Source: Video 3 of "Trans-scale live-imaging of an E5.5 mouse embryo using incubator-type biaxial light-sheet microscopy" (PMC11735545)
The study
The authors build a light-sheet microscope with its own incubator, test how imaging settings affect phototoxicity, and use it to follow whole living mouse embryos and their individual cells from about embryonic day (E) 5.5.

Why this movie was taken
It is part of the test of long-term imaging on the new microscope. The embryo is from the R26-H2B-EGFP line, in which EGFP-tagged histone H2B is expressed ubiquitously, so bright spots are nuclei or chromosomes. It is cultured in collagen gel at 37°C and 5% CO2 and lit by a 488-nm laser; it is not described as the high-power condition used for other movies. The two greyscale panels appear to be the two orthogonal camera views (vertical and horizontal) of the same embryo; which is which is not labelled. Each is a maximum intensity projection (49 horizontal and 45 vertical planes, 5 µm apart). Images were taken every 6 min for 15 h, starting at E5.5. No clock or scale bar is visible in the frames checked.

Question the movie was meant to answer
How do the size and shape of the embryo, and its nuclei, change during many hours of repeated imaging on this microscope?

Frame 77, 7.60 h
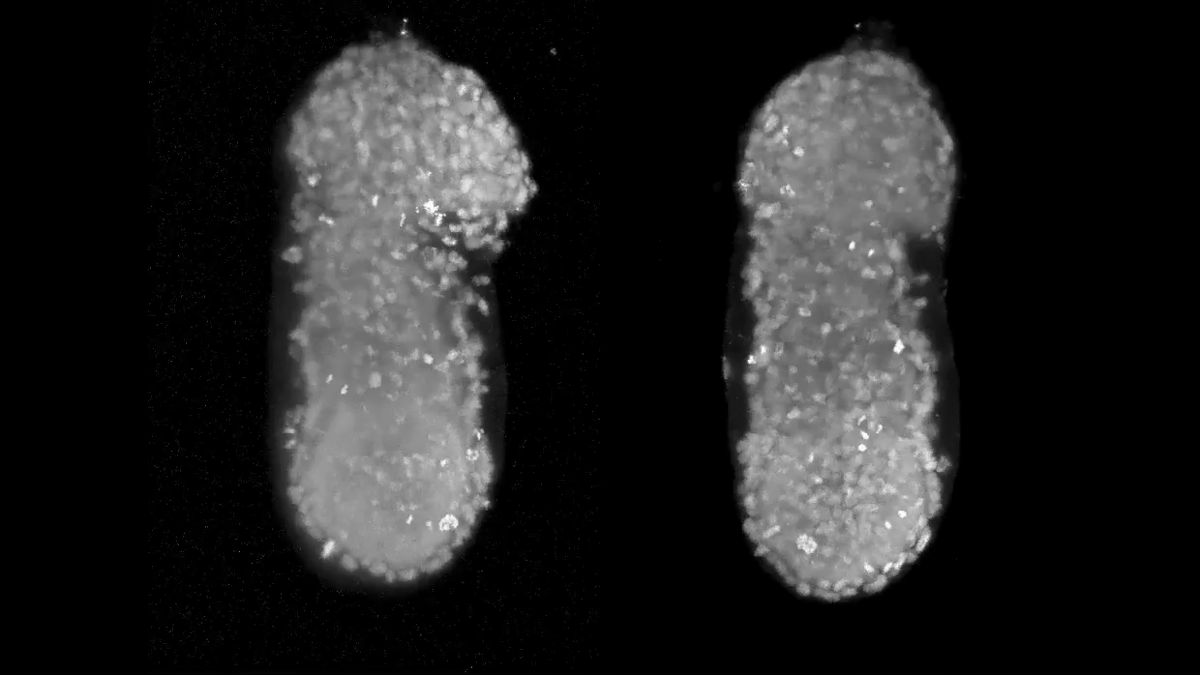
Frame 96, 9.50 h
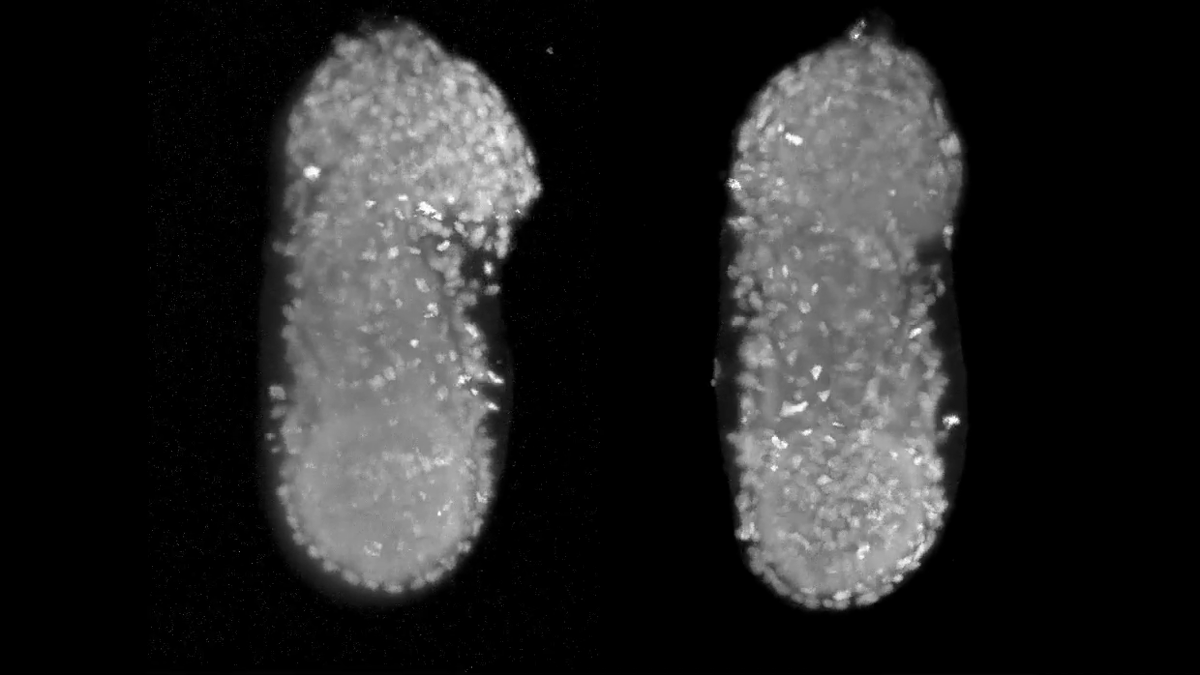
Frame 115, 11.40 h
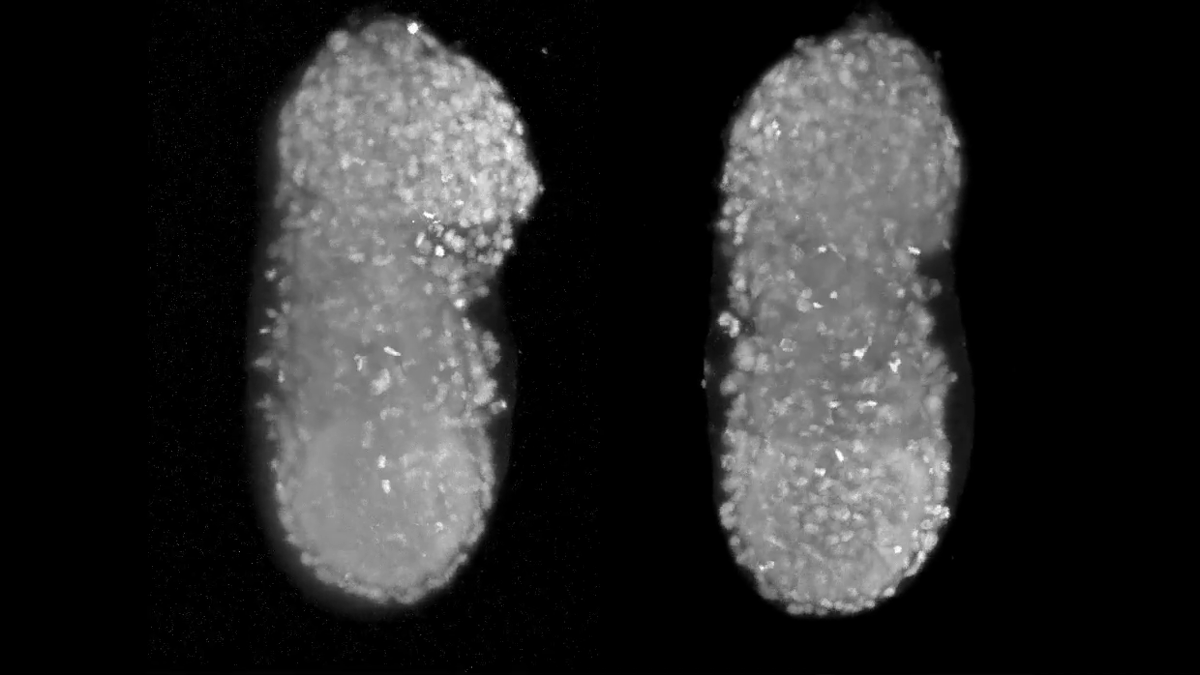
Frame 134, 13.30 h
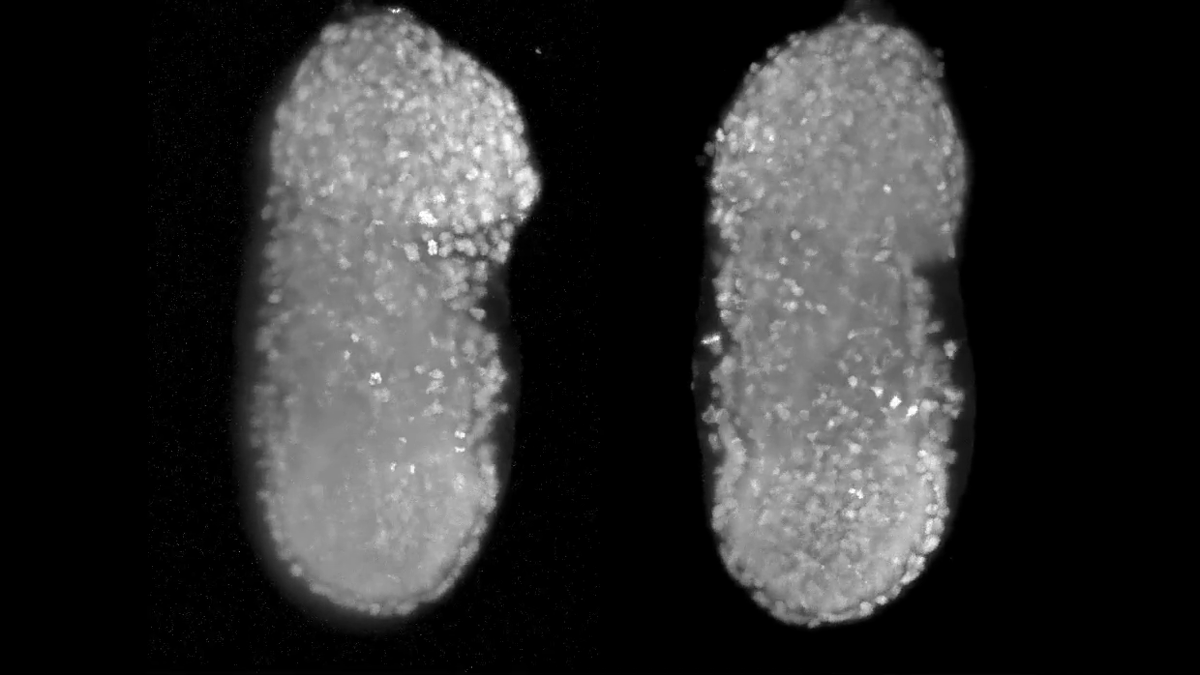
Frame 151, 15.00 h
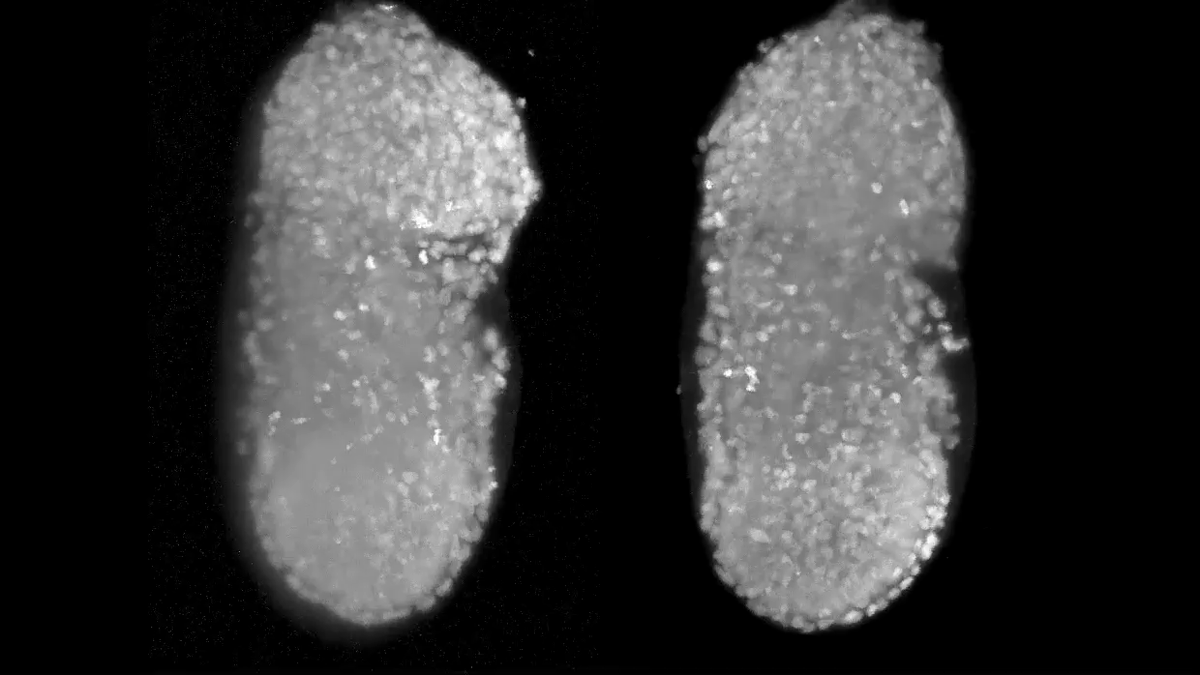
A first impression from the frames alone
Mitotic plates near the epiblast border seem to change preferred orientation between two bursts. Around 9.4-9.5 h several bright plates beside the border lie mostly across the cylinder, implying spindles along the proximal-distal axis. Around 12.8-13.2 h another group, mainly on the side the notes call posterior, lies mostly along the cylinder, implying more circumferential division. The first group coincides with the end of the interval with the largest length gain (7.6-9.5 h); the second falls in a period when girth still increases more than length. A tissue-level switch in division orientation could redirect growth, but only a few plates are visible, the tissue layer is unresolved, and plates tumble before anaphase.

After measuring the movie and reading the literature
No switch in cell division direction shown
In one growing mouse embryo, chromosome plates near the epiblast border look turned differently at two times, but the 11 dividing cells followed until their chromosomes separated give no evidence of a switch in division direction.

What the claim needs most, 3D anaphase axes by tissue in several embryos, cannot be obtained here. This report rests on 11 projected anaphases in one embryo, and no second healthy E5.5 movie was among those opened.

The claim is that cells just above the epiblast border divide along the embryo near 9.5 h and around it near 13 h. The impression has a basis: bars lie mostly across the cylinder in frames 94-95, and several lie along it in frames 128-130. Following the same cells to chromosome separation does not support a switch. In the first window 3 of 5 divisions are nearer the long axis and 2 of 5 circumferential; in the second, 4 of 6 and 2 of 6. The difference is slightly opposite to the claim and far from significant (p=0.57).

One weakness matters. The two circumferential divisions of the first window depend on how four bars in frame 98 are paired. One pair fits well: its bars are parallel, nearly perpendicular to their axis, and centred 6 px from an earlier plate. The other fits less well. The alternative pairing fits worse, but would make the first window 5 of 5 longitudinal and restore the claimed sign, without significance (p=0.14 to 0.27). Even then, 4 of 6 later divisions remain longitudinal.

Two features explain the impression. The two most obvious along plates in frame 129 are sister sets from one cell. And plates turn: two cells clearly rotate by about 50 degrees in a single 6-minute interval before dividing lengthwise. Spindle rotation before anaphase is described in Xenopus epithelium; its cause here is untested.

Automated plate averages have the claimed sign (one-sided p=0.15 in the right band, 0.08 pooled). The detector recovers injected plates well (99 of 108), but it failed a biological edge control, so it cannot settle the matter. A whole-panel scan gave p=0.012 for some pair of windows, but the claimed windows differ there by only 0.04.

One cell of the second group lies inside the endoderm row and another in the outer row in Video 4; tissue names are inferred. Most right-panel length gain at 7.6-9.5 h is at the ectoplacental end, away from this band; growth coupling itself is untested.

The source text and Figs 4, 5, S4 and S6 do not plot division axis over time. The nearest opened paper covers coordinated visceral endoderm divisions, with no match for orientation. I conclude that differing plate orientations are visible, but a tissue-level switch is not shown; a weak or layer-restricted bias remains possible.

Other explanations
1. Real tissue-level reorientation (about 6%). For: sign of plate averages; sign under the alternative pairing. Against: 4 of 6 later divisions are PD, opposite to the claim; no test significant.
2. Layer composition (about 5%): the groups sample layers with different fixed axes. For: at least two layers in the second group. Against/untested: only two cells could be placed in a layer, so no layer-specific axis was measured.
3. Projection effect (about 4% as sole cause). For: the 3 silhouette-edge divisions followed (left edge frame 95, right edge frames 127 and 130) all look PD. Against: edge plates in general show no across bias, although that set is contaminated.
4. Growth coupling was not tested causally. Right-panel length rises 552 to 590 px at 7.6-9.5 h, but the ectoplacental top moves about 30 px against about 8 px at the distal tip; the left panel gains 17 px. The right panel also rose 468 to 509 px at 0-1.9 h, partly from an unstable mask at the top.

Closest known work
Nearest opened: PMC6553843 (passages), coordinated cell divisions in live embryonic visceral endoderm during AVE migration. Same: live post-implantation mouse embryos and timed divisions. Differs: no match for orientation or angle. PMC5839792 (passages): summarises Xenopus epithelial spindles rotating after metaphase and oscillating before anaphase. Same: plates turn before anaphase; differs in organism and tissue. PMC13046470 (opened by keyword): epiblast cell long axes relative to the visceral endoderm boundary, not division axis. PMC1978209 and PMC7335183: titles/abstracts only, not opened. Left as new: nothing established; five searches found no report of a timed switch, but this movie does not show one.

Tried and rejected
First detector run returned nothing and was replaced. Automatic anaphase-pair finder: 83 candidates in the movie, 4 per window in the right band (4, 27, 50, 62 vs 3, 4, 63, 65), support only. Scan for any pair of windows: right band p=0.14, left 0.52, pooled 0.70, but whole right panel p=0.012; this goes against uniform randomness, though the claimed windows differ there by only 0.04, and sister plates and fragments count separately, so I cannot interpret it. Silhouette-edge control failed. V1/V5 orientation values show strong biases but from mostly interphase nuclei, so unused. One along plate, (919,423), frames 126-130, has no clear sister pair; if scored as circumferential, the right-panel contrast is 0.03 vs 0.11 (p=0.65 in the claimed direction), or 0.78 vs 0.11 with the alternative pairing (p=0.17). One further border pair in the left panel, frame 134, is PD; adding it gives 0.22 vs 0.53.

